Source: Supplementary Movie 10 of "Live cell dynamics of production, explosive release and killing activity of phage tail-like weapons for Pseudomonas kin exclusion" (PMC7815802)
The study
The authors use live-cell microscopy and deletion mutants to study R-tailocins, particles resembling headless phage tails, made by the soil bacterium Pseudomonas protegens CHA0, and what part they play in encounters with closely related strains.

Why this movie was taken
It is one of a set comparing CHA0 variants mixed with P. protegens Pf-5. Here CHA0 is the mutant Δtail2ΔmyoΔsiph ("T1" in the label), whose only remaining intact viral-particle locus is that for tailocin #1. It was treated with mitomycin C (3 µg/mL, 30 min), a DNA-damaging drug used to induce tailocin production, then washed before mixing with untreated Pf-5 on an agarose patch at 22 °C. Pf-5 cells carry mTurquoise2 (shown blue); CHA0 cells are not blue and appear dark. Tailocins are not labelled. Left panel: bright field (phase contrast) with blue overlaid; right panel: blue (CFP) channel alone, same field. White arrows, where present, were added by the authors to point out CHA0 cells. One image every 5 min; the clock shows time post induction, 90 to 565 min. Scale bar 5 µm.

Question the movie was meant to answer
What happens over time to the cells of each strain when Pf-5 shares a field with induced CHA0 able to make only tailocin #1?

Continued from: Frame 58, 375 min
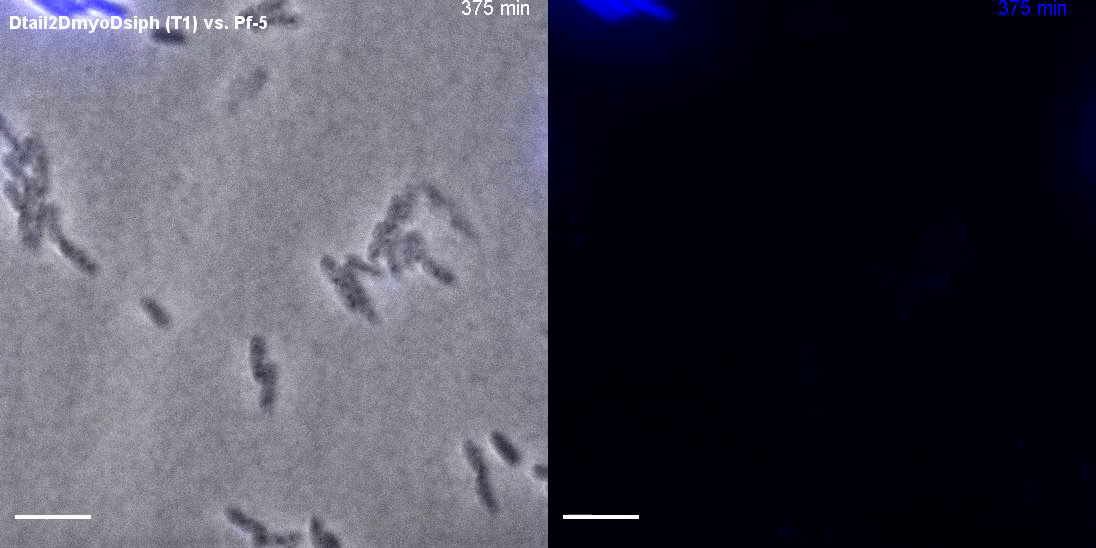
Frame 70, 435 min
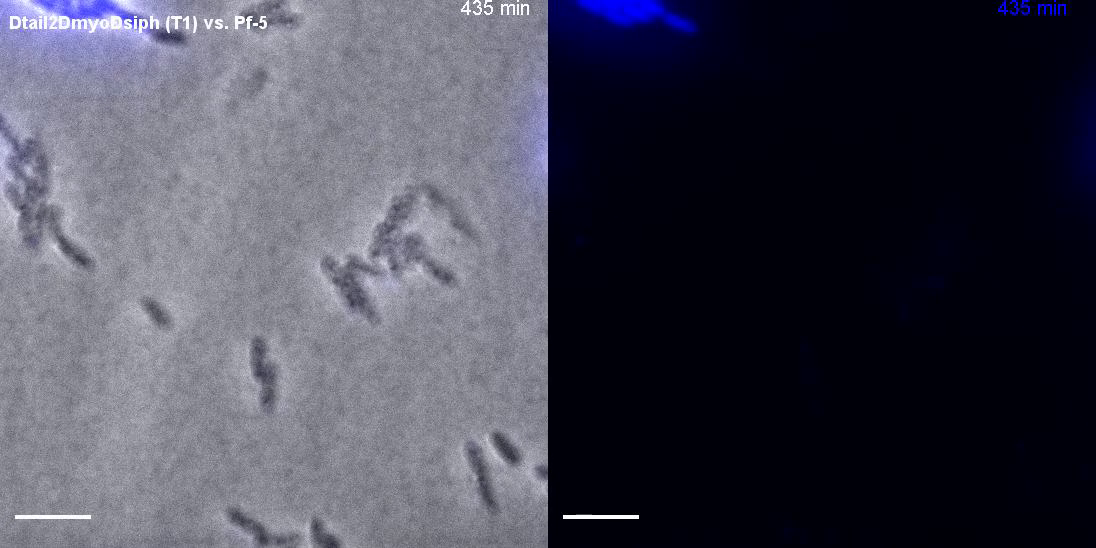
Surviving Pf-5 is recolonising the edge of the killed zone while the original population stays dead. The group at the upper left keeps extending, its leading rod moving about 1.7 µm inward over the hour and now reaching the dark CHA0 rod near the top. Because nearly all the emptied cells hold their places, growth behind that rod is probably pushing it. It keeps its mTurquoise2 throughout, so its envelope remains sealed where resident Pf-5 failed earlier. Free tailocin #1 has therefore probably fallen below a killing dose through adsorption to cells and debris or diffusion, although lower susceptibility would look the same.

Diffuse mTurquoise2 signal also strengthens at the right edge, probably from a second Pf-5 group growing just out of view.

No emptied Pf-5 regrows. Their rod outlines persist more than three hours after many of them leaked, so the walls resist rapid breakdown; the emptied lower-right pair only swings into a straighter line. The curved CHA0 rod stays granular, and the remaining smooth CHA0 rods neither grow nor burst, so no visible release renews the attack.

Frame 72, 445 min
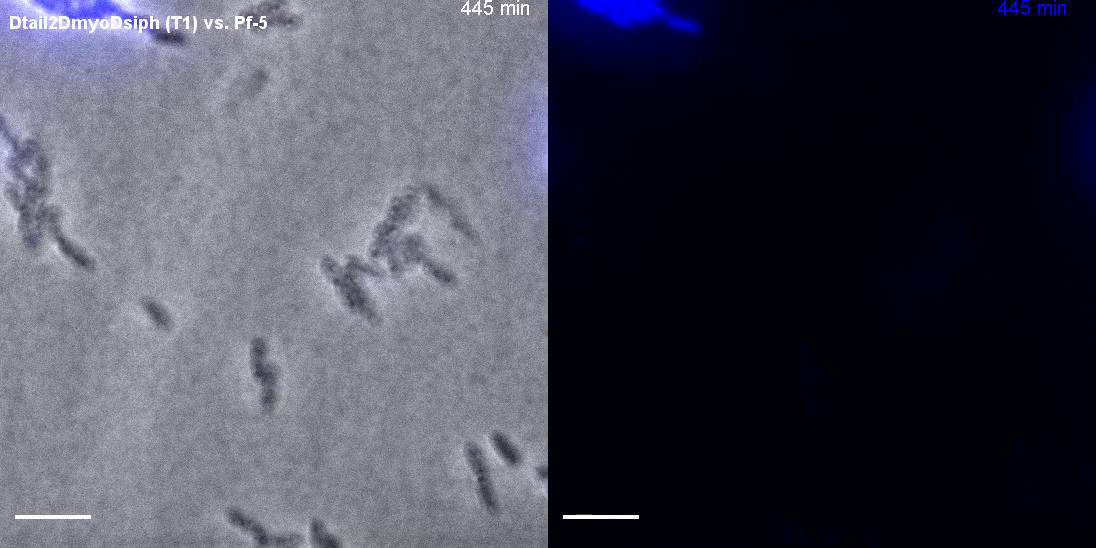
The stalemate holds: Pf-5 at the upper left keeps growing slowly while the resident cells stay dead. Its leading rod moves inward by only about 0.3 µm in ten minutes, close to its pace over the previous hour, and keeps its mTurquoise2 although it now lies beside the dark rod near the top. Continued integrity at this margin is further, modest support for little active tailocin #1 remaining there, though these cells may simply be less susceptible. The slow advance does not measure their growth rate, because most of the group lies out of view and may be expanding in other directions.

The emptied Pf-5 cells keep their granular rod outlines and regain neither fluorescence nor length, so their loss of envelope function looks irreversible. No CHA0 cell bursts. The isolated CHA0 rod looks slightly softer, but its outline persists and neighbouring contrast also shifts, so this is probably focus rather than lysis.

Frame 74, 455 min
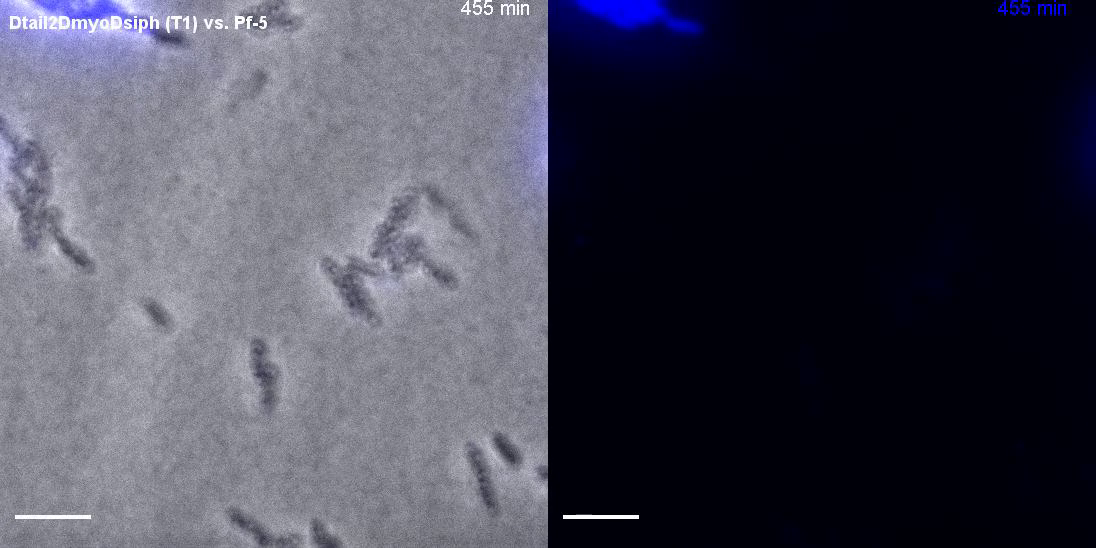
Neither strain changes visibly over these ten minutes. The Pf-5 group at the upper left keeps its mTurquoise2, and its leading rod hardly advances beside the dark rod near the top. This pause is too short to show that growth has stopped, since that rod moves only as far as unseen cells behind it push, and the dark rod may be in its way. Its sealed envelope still fits little active tailocin #1 at this margin, or lower susceptibility, without separating the two.

The emptied Pf-5 cells, including the granular pair below the central cluster, neither regain fluorescence nor lengthen. Their walls therefore still hold the rod outline long after the membranes failed, with no sign of delayed wall digestion. The isolated CHA0 rod keeps its size and outline, supporting the view that its softer look at 445 min was focus. No producer bursts, so no new tailocin release is evident.

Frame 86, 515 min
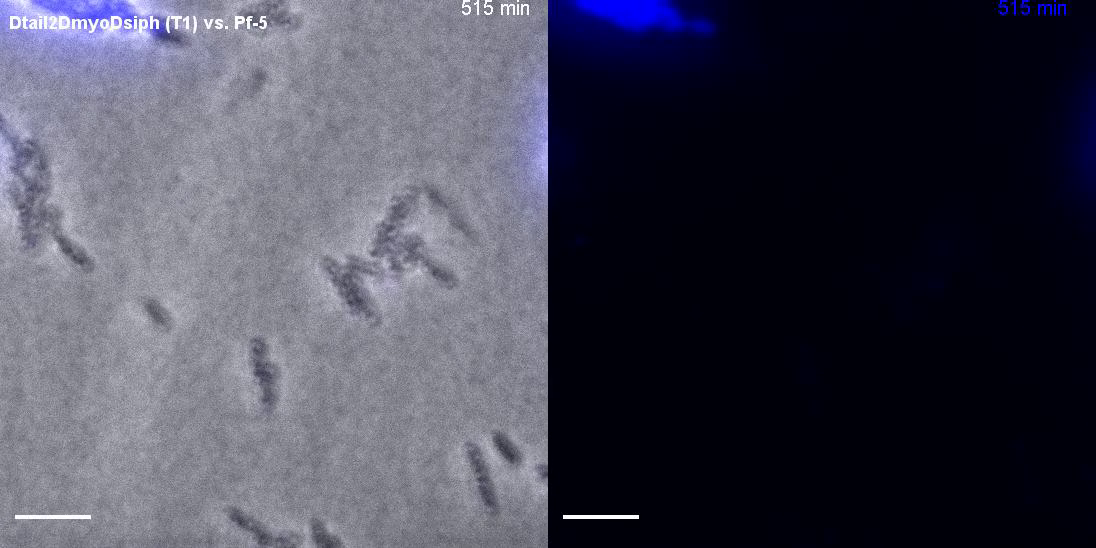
Pf-5 continues its slow return from outside the killed zone, so the pause at 455 min was not an arrest. The leading rod at the upper left moves inward by about 0.7 µm over the hour, slower than the roughly 1.7 µm of the hour before 435 min, while the visible part of the group widens by around a fifth. Crowding, changed push direction or declining nutrients could each slow the leading rod; renewed tailocin attack is less likely, because the group stays filled with mTurquoise2 and no rod visibly empties. The diffuse signal at the right edge also strengthens, as expected if a second group is growing or approaching just out of view, though no cell outline yet confirms it.

The resident Pf-5 cells neither regain fluorescence nor lengthen, and their granular remains keep their places and outlines. Regrowth therefore appears to come from cells outside the original field, rather than from recovery of the injured cells. The remaining smooth CHA0 rods neither grow nor burst, consistent with lasting arrest and no new release.

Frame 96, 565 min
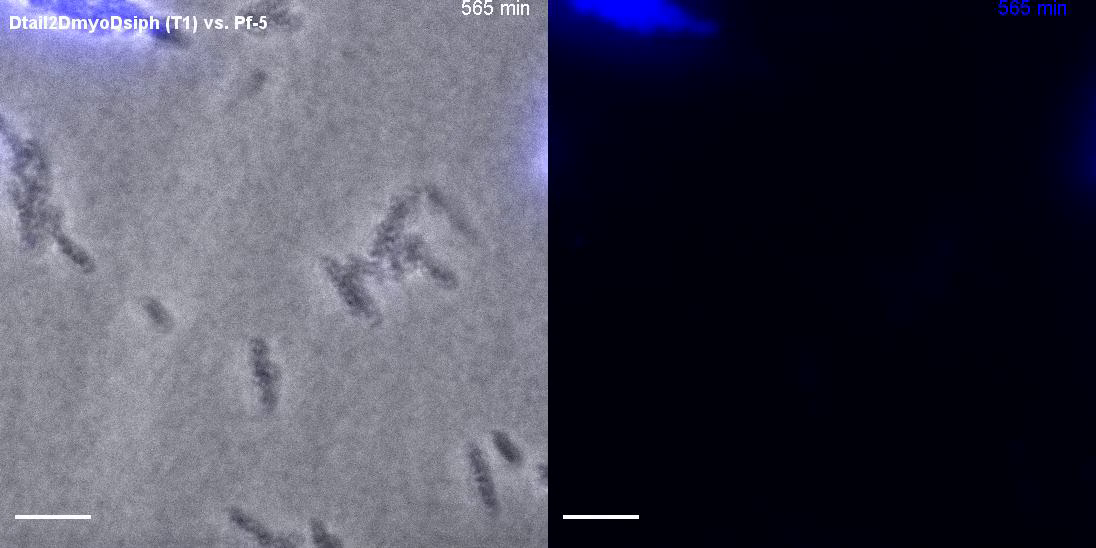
Pf-5's return from outside slows but does not fully stop. Over 50 minutes the leading edge of the upper-left group gains only 0.1 to 0.2 µm, against about 0.7 µm in the hour before, yet the visible part of the group still widens by around a tenth. The group keeps its mTurquoise2 and no cell empties, so crowding, nutrient depletion or growth in another direction is more likely than renewed attack. The right-edge signal persists without a cell outline, so a second group there remains an inference.

The emptied resident Pf-5 cells stay granular and in place, and the smooth CHA0 rods neither grow nor burst. By the end, every resident Pf-5 cell had stopped growing, at about the time of the first CHA0 bursts, and leaked, most of them within about 75 minutes. In the study's companion movie, Pf-5 beside lysing, induced CHA0 limited to tailocin #2 kept growing and stayed fluorescent. Together these support tailocin #1 as sufficient, among CHA0's viral-particle loci, for producer lysis and Pf-5 killing. Particles are unseen and no strain lacking all these loci is shown here, and Pf-5's own lysis genes could still help finish its cells.

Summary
R-tailocins leave a producer only when it lyses, and the freed particles puncture the envelopes of susceptible relatives. Until about 150 min, Pf-5 grew and divided, while some DNA-damaged CHA0 cells elongated, probably assembling tailocin #1. A CHA0 cell at the right edge was gone by 150 min, three more burst by 155, one first rounding into a sphere, and a surviving pair burst by 190 min. Other CHA0 rods stayed dense; one of them turned granular at about 360 min without bursting.

Pf-5 stopped growing at about 155 min, within minutes of the first bursts, and its mTurquoise2 then rose while growth no longer diluted it. The first cell leaked at 180 min, most residents had emptied by 225 min, and the last failed between about 295 and 340 min. Known tailocins dissipate membrane potential, so this loss of protein probably reports a later, larger envelope failure. The victims kept granular rod outlines, so their walls largely held, and none recovered. From 320 min fluorescent Pf-5 entered from outside the field at the upper left, then slowed by 565 min. Tailocins cannot replicate, so killing probably faded as particles were adsorbed or diluted.

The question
CHA0 able to make only tailocin #1 still lyses, though not every cell does, and the Pf-5 cells originally in the field then stop growing and lose cytoplasmic protein. The movie answers what happens clearly: CHA0 bursts between 140 and 155 min and again by 190 min, Pf-5 growth stops at about 155 min, and leakage runs from 180 min, mostly by 225 and completely among residents by 340. It answers the cause only partly, since particles are unseen. The order and the loss of cells far from visible ghosts fit spreading tailocin #1. A companion movie adds support: with induced CHA0 limited to tailocin #2, Pf-5 beside lysing cells kept growing, which makes carried-over drug or general lysate toxicity unlikely, although fewer producers burst early there. A contribution from Pf-5's own lysis genes is not excluded.

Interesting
First, Pf-5 stops growing well before it leaks, by 25 minutes to nearly three hours, and at least four cells or joined pairs leaked in two abrupt steps with a steady plateau between, in one case over two hours long. Early disabling of the membrane may precede its failure, with partial resealing. I am confident of the delay and the steps, much less of the cause. A membrane-potential dye with propidium iodide would time each step, and Pf-5 lacking its lysis genes would show whether they finish the job.

Second, several CHA0 rods neither grow nor burst through 565 min, and one turns granular without bursting. They may be DNA-damage casualties that never activated tailocin genes, or activated them without lysis. The arrest is clear, its cause a guess. A tailocin-promoter reporter with a DNA-damage reporter, then plating or fresh medium, would separate these.

Third, Pf-5 at the upper left stays fluorescent and grows beside the killed zone. A low dose is likelier than resistance: in a wider companion movie of the same pairing, larger Pf-5 groups that lost some cells grew on. But I am unsure. Re-exposing its descendants to purified tailocin #1 would distinguish them, and wider-field imaging would map killing against distance from lysed producers.

